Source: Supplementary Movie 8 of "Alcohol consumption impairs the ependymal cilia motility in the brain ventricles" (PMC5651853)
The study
The authors film motile ependymal cilia in fresh brain sections, sort them into types by beating frequency and beating angle, and test what ethanol does to their beating, applied to mouse slices or given to rats by oral gavage.

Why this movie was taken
The printed label reads LV_TypeII_Control, i.e. type II cilia of the lateral ventricle, no ethanol. The supplementary legend numbered 8 describes a different, ethanol-treated sample, so the label is followed here. It best fits the control of the rat experiment (two-month-old Wistar rats given water by oral gavage for seven days), but a wild-type C57BL/6 mouse section cannot be excluded. Single panel, live differential interference contrast (DIC), greyscale, no fluorescent marker; 60x oil objective, sections kept at 37 °C. Stated capture rate is 200 frames per second; the file has 200 frames. The printed clock runs 00:00 to 00:31, units not given and hard to reconcile with that rate. No scale bar.

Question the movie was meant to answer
How do type II ependymal cilia of the lateral ventricle move without ethanol, at what frequency and through what angle?

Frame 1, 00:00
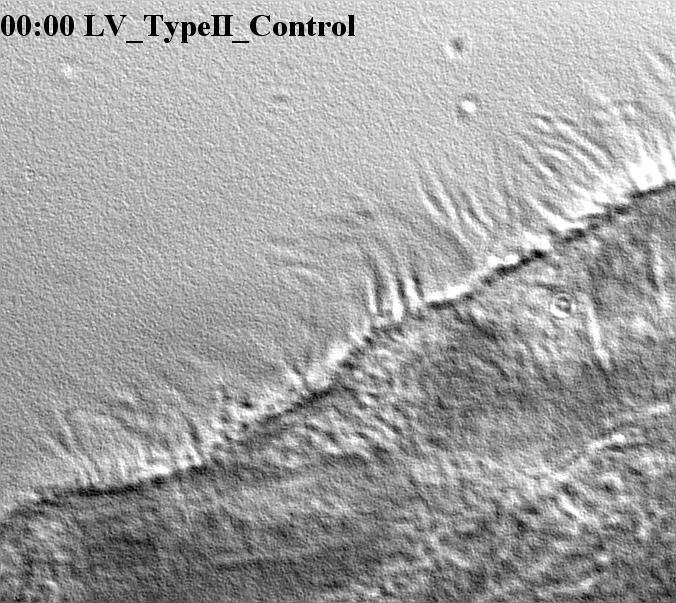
Multiciliated ependymal cells line this wall of the lateral ventricle, and their cilia project in tufts from the apical border into the fluid-filled space, where cerebrospinal fluid would be in life. From other work, each cilium is a 9+2 axoneme anchored by a basal body. Dynein arms burn ATP to slide neighbouring doublet microtubules, and because the doublets are tied together, the sliding becomes bending. Basal bodies aligned within and between cells give the strokes a shared direction, so the tufts move fluid along the wall.

The experiment measures how often and through what angle type II cilia swing without ethanol, the baseline against which ethanol's effect can be judged.

In this frame the ciliated surface looks intact: the apical border is continuous, and long, separate shafts can be followed in several tufts. Cilia within a tuft lie roughly parallel, as expected if their basal bodies share an orientation, but tufts differ in posture. One near the middle of the wall stands fairly upright, while others lean or curve along the wall, so they are probably at different phases of the beat. Fainter shafts may lie out of focus or be moving. A single frame cannot show beating, its direction or its frequency.

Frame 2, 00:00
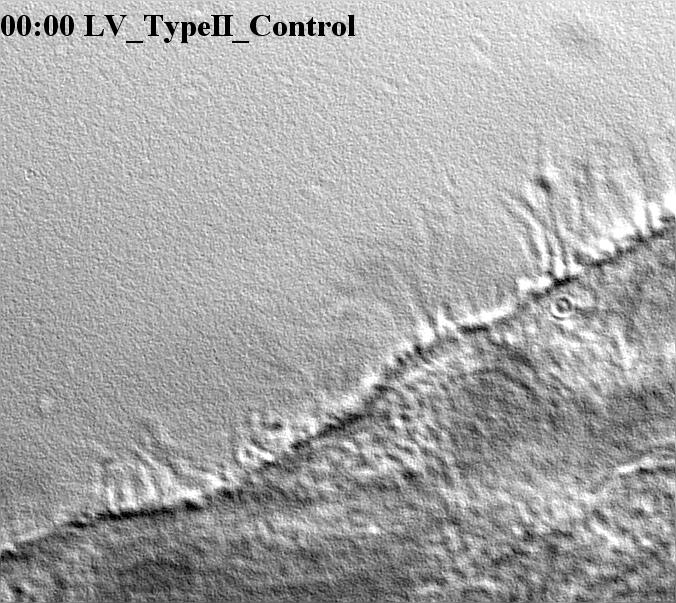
The cilia have changed posture relative to their own cells, the first evidence here that they are beating. The upright tuft at mid-wall has lost its distinct shafts, leaving short basal stubs and faint traces above. Further up the slope, the long leaning shafts are gone, and steeper, gently curved shafts now rise from the neighbouring apical border. At the other end of the wall, a tuft shows clearer, arched shafts.

Probably, dynein-driven sliding is bending each axoneme above its anchored basal body, so the shafts swing while the bases stay with the border. Some apparent losses could instead be cilia swinging out of focus or blurring.

The apical border and underlying tissue also moved together, past a small ring that stayed fixed and so probably lies in the optics. This is most likely slice or stage movement, so beating angle must be measured relative to the border. Two postures cannot give stroke direction or frequency.

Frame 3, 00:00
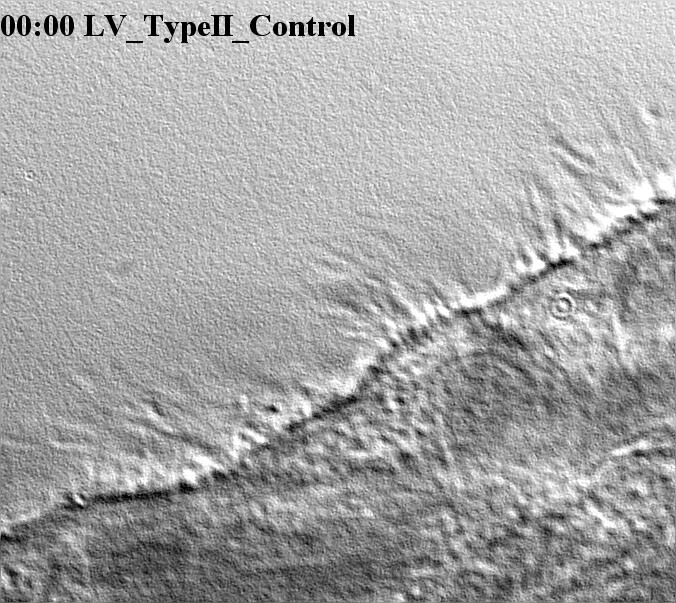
The cilia of the mid-wall tuft are at a different phase of their beat. Where only basal stubs and faint traces could be followed, a row of shafts now leans down the slope from closely spaced bases. This supports the earlier idea that those cilia had swung out of focus or blurred rather than been lost. The bases stay in line along the apical border, as expected if basal bodies anchor the axonemes while dynein-driven sliding bends the shafts above them.

At the lower end of the wall, the arched shafts have given way to longer ones leaning the same way, and several shafts up the slope do likewise. That common lean fits basal bodies sharing an orientation across cells, though it could also be a passing similarity in phase. It does not reveal whether this is the effective or the recovery stroke.

The border and tissue have again shifted together, toward the ventricle, so this displacement is not ciliary beating.

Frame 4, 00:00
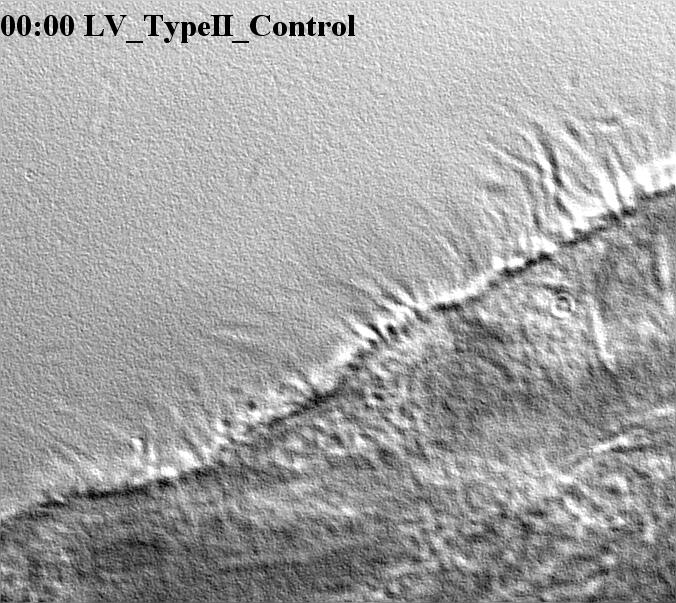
The tufts have moved to different beat phases, so the lean they shared last time was at least partly a passing match in phase. In the upslope tuft, where only a few separate shafts were clear, many long, curved cilia now fan out and bow down the slope from anchored bases. At the lower end, the long leaning shafts have given way to short, steeper segments and faint traces. The mid-wall tuft keeps its lean, but its shafts are clear mainly near the border.

Curvature along the upslope shafts fits dynein-driven sliding becoming active bending, rather than rigid cilia tipping at their bases. Phase differences between tufts could reflect fluid coupling or independent beating; these frames cannot separate the two.

The tissue has now swung back close to where it lay in the first frame, so the early shifts look like a to-and-fro movement of the whole slice or stage rather than a steady drift. A streak beneath the epithelium is sharp again as it was then, so focus probably changes with the swing and may explain some shafts that appeared or faded. The stroke direction remains unresolved.

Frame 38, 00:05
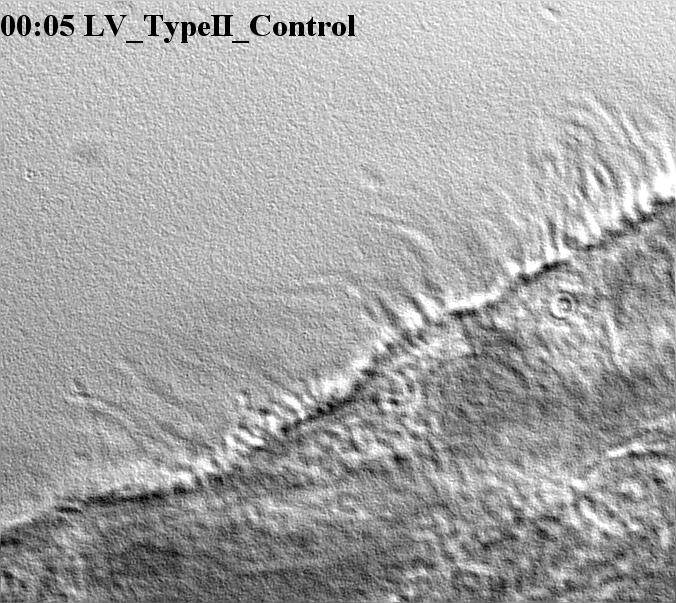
The ependymal cilia are still beating after the slice itself has come nearly to rest. The border and deeper tissue swung together with a period of about three captures, at first by up to roughly a third of a cilium's length, and this faded over the first twenty or so captures. That is probably slice or stage vibration settling. The beat outlasts it, so the vibration is not what moves the cilia.

The apical border remains continuous and the same stretches of wall carry tufts in new postures, so this untreated epithelium appears to be holding a working baseline. At the lower end, where short segments and faint traces were visible, long shafts again lean down the slope, showing that those cilia had only changed phase or focus.

The upslope cilia now rise steeply from their bases and arch toward the same side at their tips. In the mid-wall tuft, short, fairly steep basal segments lie beneath faint, bowed distal traces. These shapes support bending along the axoneme, probably because dynein-driven sliding is unevenly distributed along its length. Continued beating implies that the cells still supply ATP. Full angle and stroke direction remain unresolved.

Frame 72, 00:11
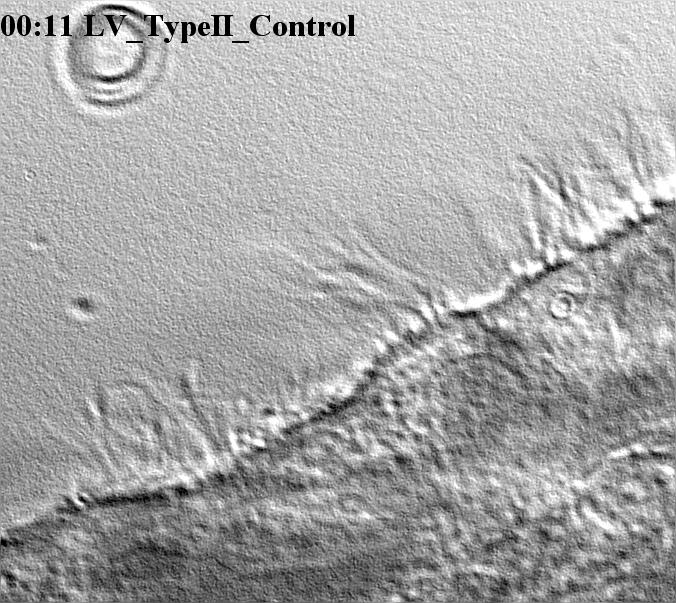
The ependymal cells keep their baseline beating, and the mid-wall tuft shows a regular cycle. About every seven or eight captures its cilia fold into a low, tight row leaning down the slope, then rise again on steep bases with hooked tips. In this frame they are in a long, low lean, out of step with the upslope tuft, and the apical border holds nearly still. The cycle would be about 26 Hz at the stated 200 frames per second but below 1 Hz by the printed clock. If whole beats pass between captures it is only an apparent rhythm.

The upslope cilia also tip and rise on fixed bases, but their postures hardly resemble one another from one capture to the next and no repeat time emerges, so a return there cannot be timed. The distal hooking at mid-wall fits bends formed along the axoneme, probably by dyneins switching activity between opposite sides. Neither swing is clearly faster, so the effective stroke remains unidentified.

A large particle crossed the fluid toward the downslope side earlier in this interval, and out-of-focus particles lie there now. The fluid therefore probably moves that way, whether driven by these cilia or by the bath.

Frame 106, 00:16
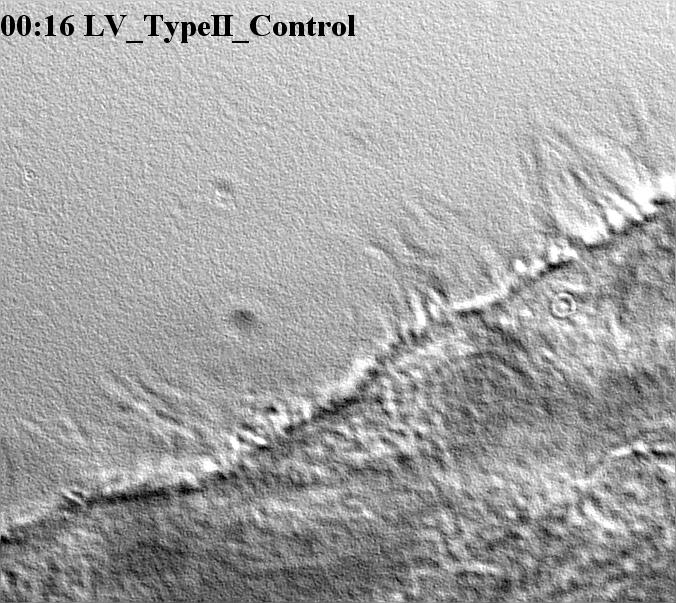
The ependymal cells maintain their baseline: the same tufts still beat, and the apical border has hardly moved, so the changes in posture belong to the cilia. The lower tuft has gone from fairly upright, splayed shafts to a low lean down the slope, while the mid-wall tuft now stands on steep basal segments beneath faint, bowed distal parts.

The mid-wall cilia keep their cycle of about eight captures, although one low-row phase was hardly visible, perhaps because the cilia then fell out of step or out of focus. Just before this they lay low, then appeared as short, strongly curved segments near the border, then as long shafts arching down the slope. Those shapes fit bends forming at different levels of the axoneme, probably through regulated dynein activity, with the curled form perhaps belonging to recovery.

Most small particles cannot be matched from one capture to the next, which is hard to reconcile with 5 ms between captures. Whole beats may therefore be skipped, in which case the apparent cycle is slower than the real one and could even run backward. Particle turnover shows the fluid's contents moving, but not that cilia drive them.

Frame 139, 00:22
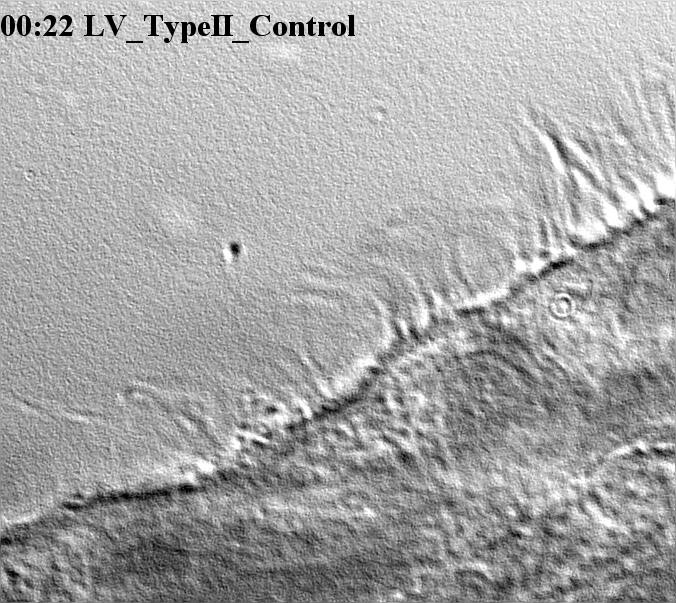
The ependymal cells are still sustaining their baseline beat: the same tufts remain active on an intact apical border that has barely moved, so there is no sign of fatigue or loss of cilia. The mid-wall cilia now rise steeply before bowing strongly, their faint tips running almost along the wall, just after being taller arches and, four captures ago, a low, tight row. That row has returned every eight captures, so the tuft's cilia stay in step with one another. The lower tuft went from upright, splayed shafts to a lean and then to low shafts with a hooked tip. Both tufts keep bending toward the downslope side, which supports basal bodies sharing an orientation and dynein activity confined to a preferred plane, although skipped beats could change the apparent order.

In the upslope tuft, neighbouring shafts now meet near their tips above separate bases. They may be clustering through contact or fluid forces, or simply crossing in projection.

Large objects have drifted along the wall toward the downslope side over several captures, covering about one cilium length or more in each. The fluid thus moves the way the tufts lean, as ciliary transport would predict, but bath flow could do the same.

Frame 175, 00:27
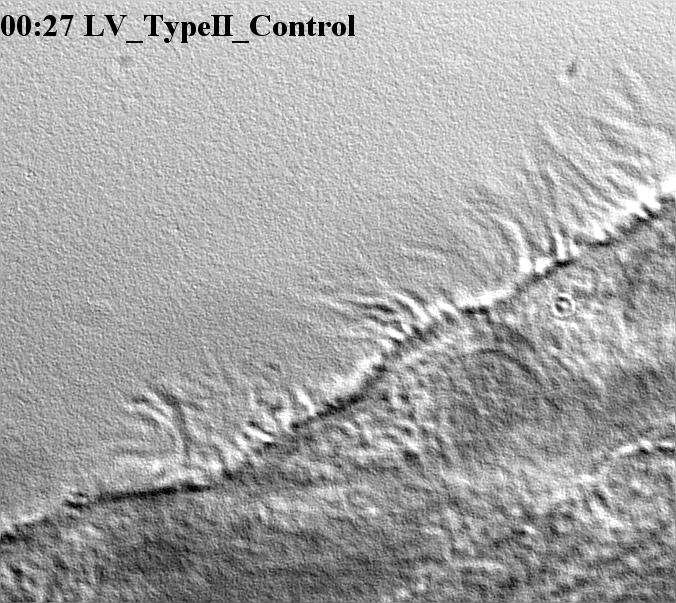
The ependymal cells are still holding their untreated baseline: the same tufts beat from an intact apical border that has barely shifted, with no cilia lost. The mid-wall low row has returned every eight or nine captures, so there is no reliable slowing. In the upslope tuft, the shafts that met near their tips separate and cross again within a few captures and now fan apart, so any contact was brief, or the shafts only crossed in projection; lasting entanglement is unlikely.

The mid-wall cilia went from tall arches to short, low bends, and now form a tight row leaning down the slope, the same posture that closes each of their cycles. The lower tuft stood tall and splayed, faded, and now shows a steep shaft beneath hooked tips. Steep bases under bent tips again fit bends located partway along the axoneme, probably set by locally regulated dyneins.

Just before this, shafts rose from a stretch of border at the lower end that now looks smooth, so its cilia are probably lying low or out of focus. The lower and upslope tufts show no matching rhythm, so they run on their own timing. Beats may be skipped between captures, leaving the true frequency and effective stroke unresolved.

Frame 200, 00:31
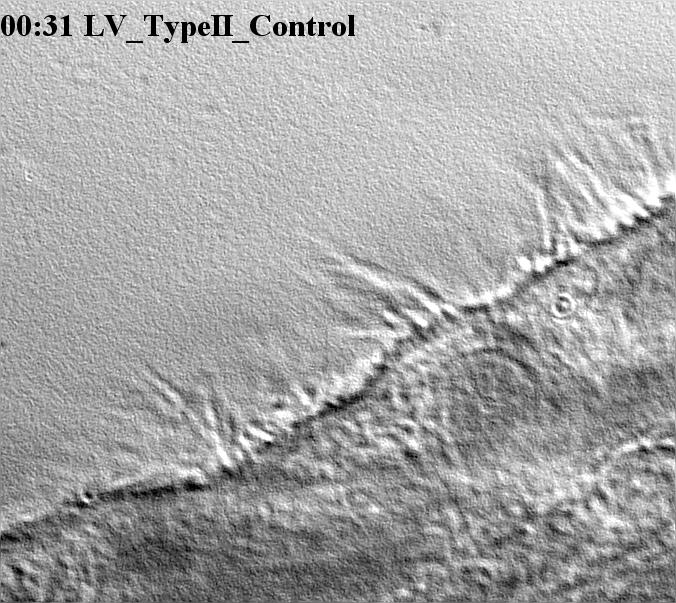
The ependymal cells end the recording still beating at their untreated baseline, with the same tufts active on an intact, nearly stationary apical border. The mid-wall cilia rose into tall, bowed shapes, showed short steep basal segments beneath faint arcs, then bent low; they now extend as long, fairly straight shafts leaning down the slope, eight captures after their last low, tight row. The lower tuft passed from hooked shafts through short, low ones to straight, splayed shafts.

In many motile cilia, the effective stroke is straighter and the recovery stroke more curved, so these extended shafts are probably in or near the effective stroke. In this tuft long, extended shafts usually come just before the tight row, and short, curled ones follow it, which would make the effective stroke point down the slope. Skipped beats could reverse this order, so its direction stays unproven.

The upslope shafts kinked, arched high and now converge again above separate bases, so this recurring approach fits similar bending cycles or overlap in projection. The wide swings persist without visible fatigue, implying continued ATP supply, but the sampling cannot give a secure frequency or full beating angle.

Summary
Multiciliated ependymal cells beat throughout (00:00 to 00:31) from an intact apical border. From other work, ATP-driven dyneins slide doublet microtubules in each 9+2 axoneme, and anchoring and cross-links turn the sliding into bending. Here the bases stay in line while the shafts above change posture. The mid-wall cilia run through a repeating cycle: they rise on steep bases with bowed tips, extend down the slope, fold into a low, tight row and rise again. From about 00:04 that row comes back every 7.9 captures on average (21 times, one return hardly visible). The lower and upslope tufts reshape without this rhythm.

At the start the border and deeper tissue oscillate together with a period near three captures, dying away by about frames 20 to 25. That is probably slice or stage vibration settling, not tissue contraction or ciliary drive. Afterwards only slight movement remains while the cilia keep moving, so their beating does not depend on that vibration. Activity shows no reliable decline, implying continued ATP supply.

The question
The movie answers partly. Untreated type II cilia make wide, bending swings, mostly toward the downslope side, with tufts out of phase. In the mid-wall tuft the visible basal segments swing by about 35° on average between their steepest and lowest postures. Individual cilia were not followed and averaging shrinks the range, so this is a lower bound, not a test of the 90° to 135° in the paper's type II definition.

The mid-wall rhythm would be about 26 Hz at 200 frames per second, slightly below the paper's type II range of 30 to 60 Hz and the 36 Hz measured in rat ependyma at 37 °C [PMC3555703]. By the printed clock it would be only 0.8 Hz, far too slow for these cilia, so it would then be an apparent rhythm made by skipped beats. Large particles move about one cilium length or more per capture and small ones cannot be matched at all, which is hard to fit to 5 ms. The true frequency therefore stays unsettled. Effective stroke direction is probably down the slope but unproven, and no comparison with other types or ethanol can be made from this movie alone.

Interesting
1. The mid-wall cilia keep a common rhythm that neighbouring tufts do not share. Each tuft may set its own pace, or differ in how its beat meets the sampling. I am confident of the mid-wall rhythm, not of why the others lack it. Faster imaging with phase maps, repeated in more viscous medium, would separate true frequency differences from fluid coupling.

2. Large objects drift along the wall toward the downslope side at about 00:06, 00:11 and 00:20, the way the tufts lean and extend. Cilia may be driving that flow, or the bath may be moving. The direction is clear, the cause is not. Tracer beads at several heights above the wall, before and after stopping the cilia, would decide.

3. A short border between the mid-wall and upslope tufts stays smooth and changes little throughout, while cilia on both sides sweep past it. It may be sparsely ciliated cell surface, a cell carrying few cilia, or cilia out of the focal plane. The persistence is clear, the cause is not. Fixing the same slice and staining acetylated tubulin, basal bodies and cell junctions would show which.

